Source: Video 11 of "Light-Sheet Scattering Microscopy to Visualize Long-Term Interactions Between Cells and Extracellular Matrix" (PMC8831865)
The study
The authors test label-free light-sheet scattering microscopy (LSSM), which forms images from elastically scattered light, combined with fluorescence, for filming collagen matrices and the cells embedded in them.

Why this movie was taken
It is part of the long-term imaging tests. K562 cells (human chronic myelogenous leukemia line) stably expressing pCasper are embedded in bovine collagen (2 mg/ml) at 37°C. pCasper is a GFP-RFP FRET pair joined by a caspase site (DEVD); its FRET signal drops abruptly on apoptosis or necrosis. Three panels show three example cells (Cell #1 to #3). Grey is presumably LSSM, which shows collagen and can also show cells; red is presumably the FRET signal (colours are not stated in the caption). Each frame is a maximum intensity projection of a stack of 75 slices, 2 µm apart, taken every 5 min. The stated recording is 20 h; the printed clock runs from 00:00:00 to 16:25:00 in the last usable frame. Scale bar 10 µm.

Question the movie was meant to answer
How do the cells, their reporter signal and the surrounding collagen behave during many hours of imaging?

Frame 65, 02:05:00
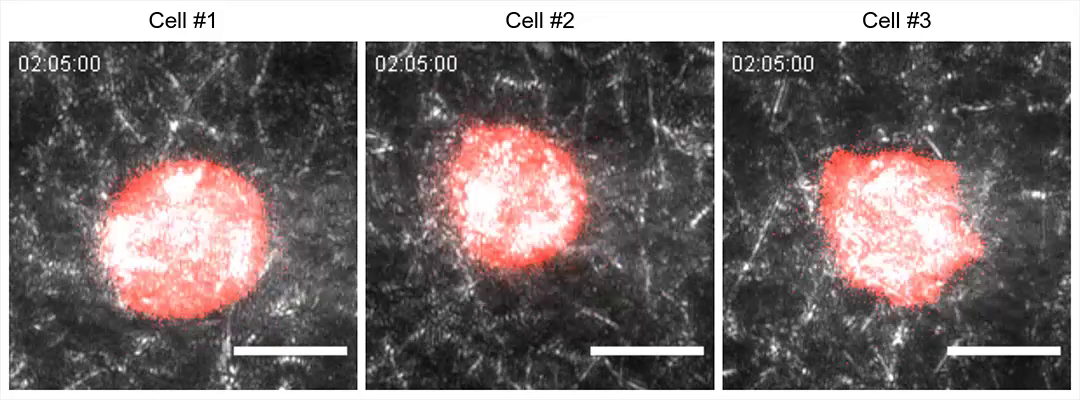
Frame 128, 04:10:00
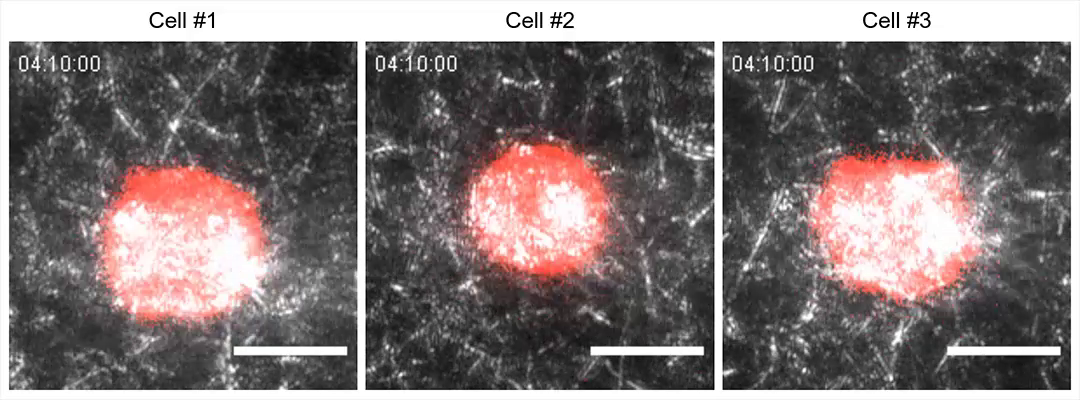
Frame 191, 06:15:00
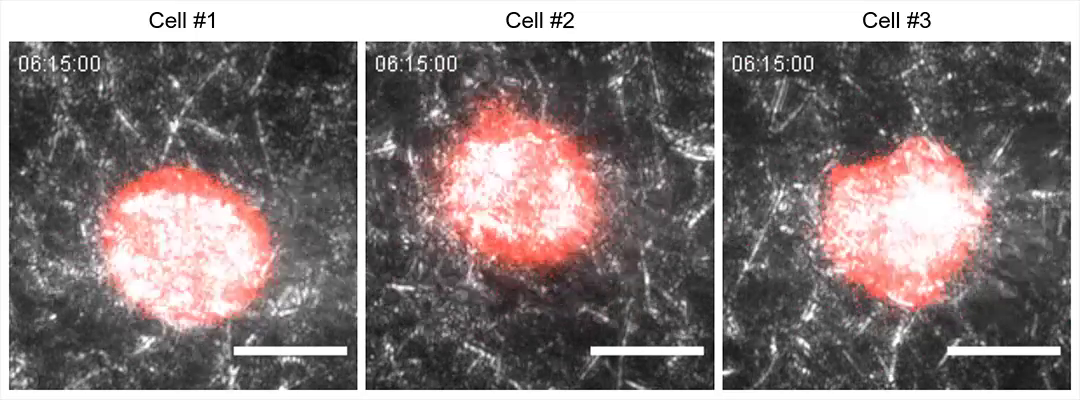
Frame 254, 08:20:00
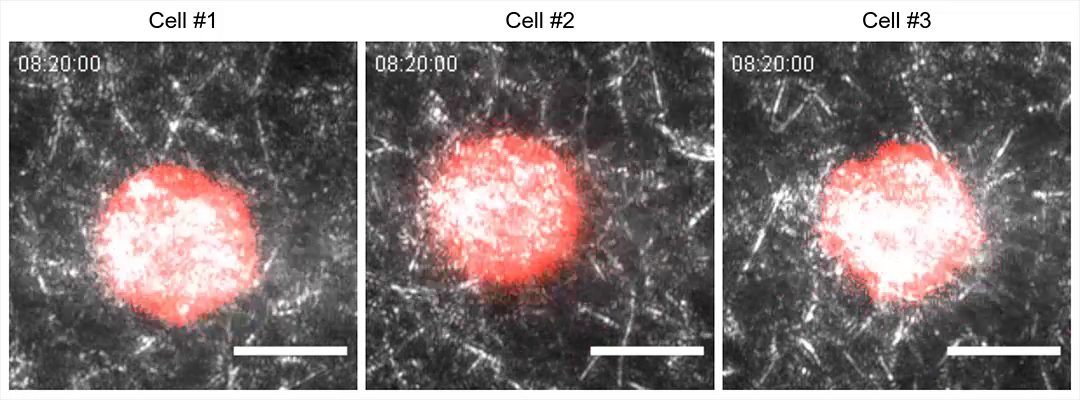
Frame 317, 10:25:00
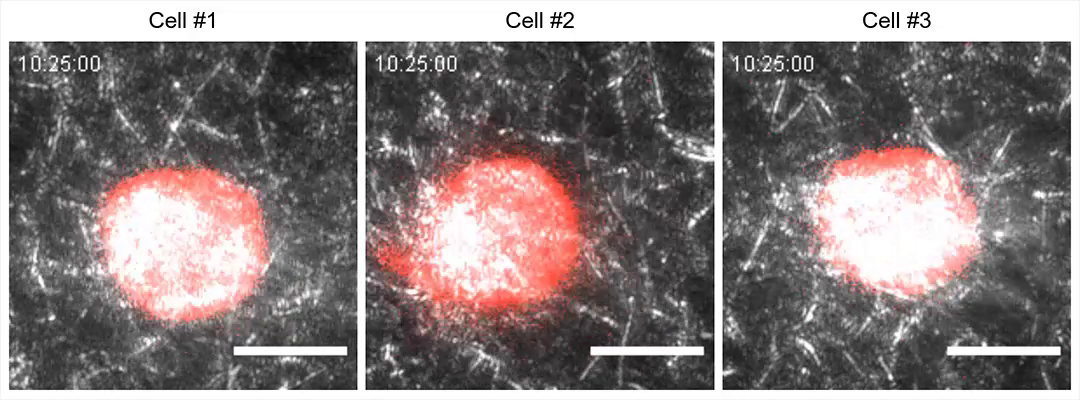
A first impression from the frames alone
The bright masses often lie along one fixed image axis, so part of the 'granule-rich mass' may be optical. Seen: in Cell #2 the scattering often forms two masses on opposite sides (00:55, 01:50, 06:30, 12:00) or a band across the cell (03:15, 08:50, 14:00, 16:25), with scatter-poor caps on the two perpendicular sides. Cell #1 shows a similar band at 04:40. A streak leaving Cell #2 at 01:20 runs along the same axis. Many frames are exceptions (for example 09:50 and 10:45, one-sided). Established: scattering from curved interfaces depends on their angle to illumination and detection, and a round cell can focus a light sheet. Inference: bright sides may partly be surfaces of the cell or nucleus facing along the sheet. Alternatively, organelles really flank a weakly scattering nucleus. This would weaken the notes' claim that granules stay behind as cytosol enters the arms, because arms pointing across the axis could look scatter-poor for optical reasons.

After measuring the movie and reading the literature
Cells' bright sides always face the same way
In scattered-light images of three living leukemia cells, the left and right sides were on average brighter than the top and bottom for 16 hours while the cell contents kept shifting, so part of the pattern may come from the lighting; the arms, almost all from one cell, looked dim whichever way they pointed.

What would settle the cause is missing: the sheet direction for this movie is not documented, and there is no rotated illumination or organelle dye. What follows is a firm pattern in three cells with an inferred cause.

Scattered-light images tempt one to read bright areas as organelles and dim areas as clear cytosol. The first reader suspected that part of the pattern in these leukemia cells follows the microscope. I reduced the movie to 198 distinct time points and measured how scattering is distributed around each cell. In 3 of 3 cells, including Cell 3, which the reader had not named, left and right are on average brighter than top and bottom. The axis lies within 30° of horizontal in 84-92% of time points, against 33% by chance, with bootstrap intervals far from zero. Inscribed circles give 82-96% in the outer ring and less at the centre. Frame-by-frame shape does not explain it, and the contents reshuffle within about an hour while the axis stays. Both sides exceed both caps in only 51-64% of time points, so one-sided masses are common, as the reader said.

An axis shared by three cells and strongest near the rim suggests illumination: surfaces facing along the sheet, or focusing by the cell. I put this at 65%. Haze around Cells 2 and 3 fits, but around Cell 1 it is brightest below. The paper describes side illumination, one-sided by default, which does not obviously predict two bright ends. Fibre orientation gave no sheet axis. In Movie 9 only 1 of 3 cells showed a horizontal axis, so I do not claim the pattern is general.

The reader also argued that arms might look dim only because they point across this axis. Cell 2 sends arms in all directions, so this can be tested, mostly in that one cell (79 of 89 arms). Relative to the rim at the same angle, arm grey is 0.68 along the axis, 0.64 obliquely and 0.66 across; after subtracting local matrix, 0.40, 0.40 and 0.45. Arms are dimmer than the rim in 87 of 89. Raw arm grey does fall across the axis, but the matrix falls equally. Direction therefore does not account for the dimness. Arms may lack organelles, or may simply be thinner; that is untested.

The paper notes that some fibres appear only from one side (Fig. 2B) but I found no analysis of scattering inside cells; Fig. 4C shows only first and last images. The practical message is modest: in this movie, paired bright masses and dim caps should not be taken as cell polarity.

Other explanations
1. Organelles really flank a nucleus along a stable axis in each cell, about 15%. For: real scatterers; one-sided masses move. Against: needs the same axis in 3 of 3 cells and survival of reshuffling. Not excluded without dyes.
2. A sample-wide mechanical axis (gel rod, cavity) orients the cells, about 12%. For: cells are slightly elongated horizontally (0.06-0.09) in 3 of 3 panels. Against: frame by frame, elongation does not positively predict the scattering axis (r = 0.04, -0.31, -0.06). Haze in the mask may cause the elongation.
3. Gravity, if image vertical is the hanging axis, about 3%. For: Cell 1's downward bias. Against: Cell 2's mean dipole points left and Cell 3 has none; no left-right pair expected.
4. Mask, clipping or projection artefact alone, about 5%. Against: inscribed circles still show it, though their position comes from the same red-plus-grey mask.
For dim arms: arms may be thinner than the body, so the maximum projection crosses fewer bright slices; not separated from organelle exclusion.

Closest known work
Nearest opened: PMC8831865 (source), which notes dependence on illumination side for fibres, not for cells. Also opened by keyword: PMC6789506, where light-sheet elastic scattering depends on polarization and shows speckle and horizontal shadows along the sheet, reduced by pivoting; same class of illumination artefact, but the passages seen do not describe bright poles in single cells. Search openings only: PMC6141597 and PMC6376877, directional shadowing and striping in fluorescence light sheets; PMC10411915, simulated angular scattering from organelles in cells. Left as new: only the measurement in three cells of this movie, and that the arm/rim ratio in mainly one cell does not depend on direction.

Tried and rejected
Collagen orientation as a compass for the sheet: weak and inconsistent in Movie 11 (single-frame axes over nearly all angles); in Movie 4 the fluorescence panel shows the same axis as the scattering panel, so it says nothing specific to scattering. Correlation length of haze fluctuations as a streak detector: no horizontal preference in Cell 1, slight in Cell 3, ambiguous in Cell 2. Movies 4 and 9 as cross-tests: inconclusive. The first mask (red plus grey) may include lateral haze; inscribed circles added. Arms were found automatically and only about ten were checked by eye; some look like broad bulges, some touch the panel edge, and successive arms of one cell are not independent. The red reporter could not be tested separately because red saturates where grey is bright.

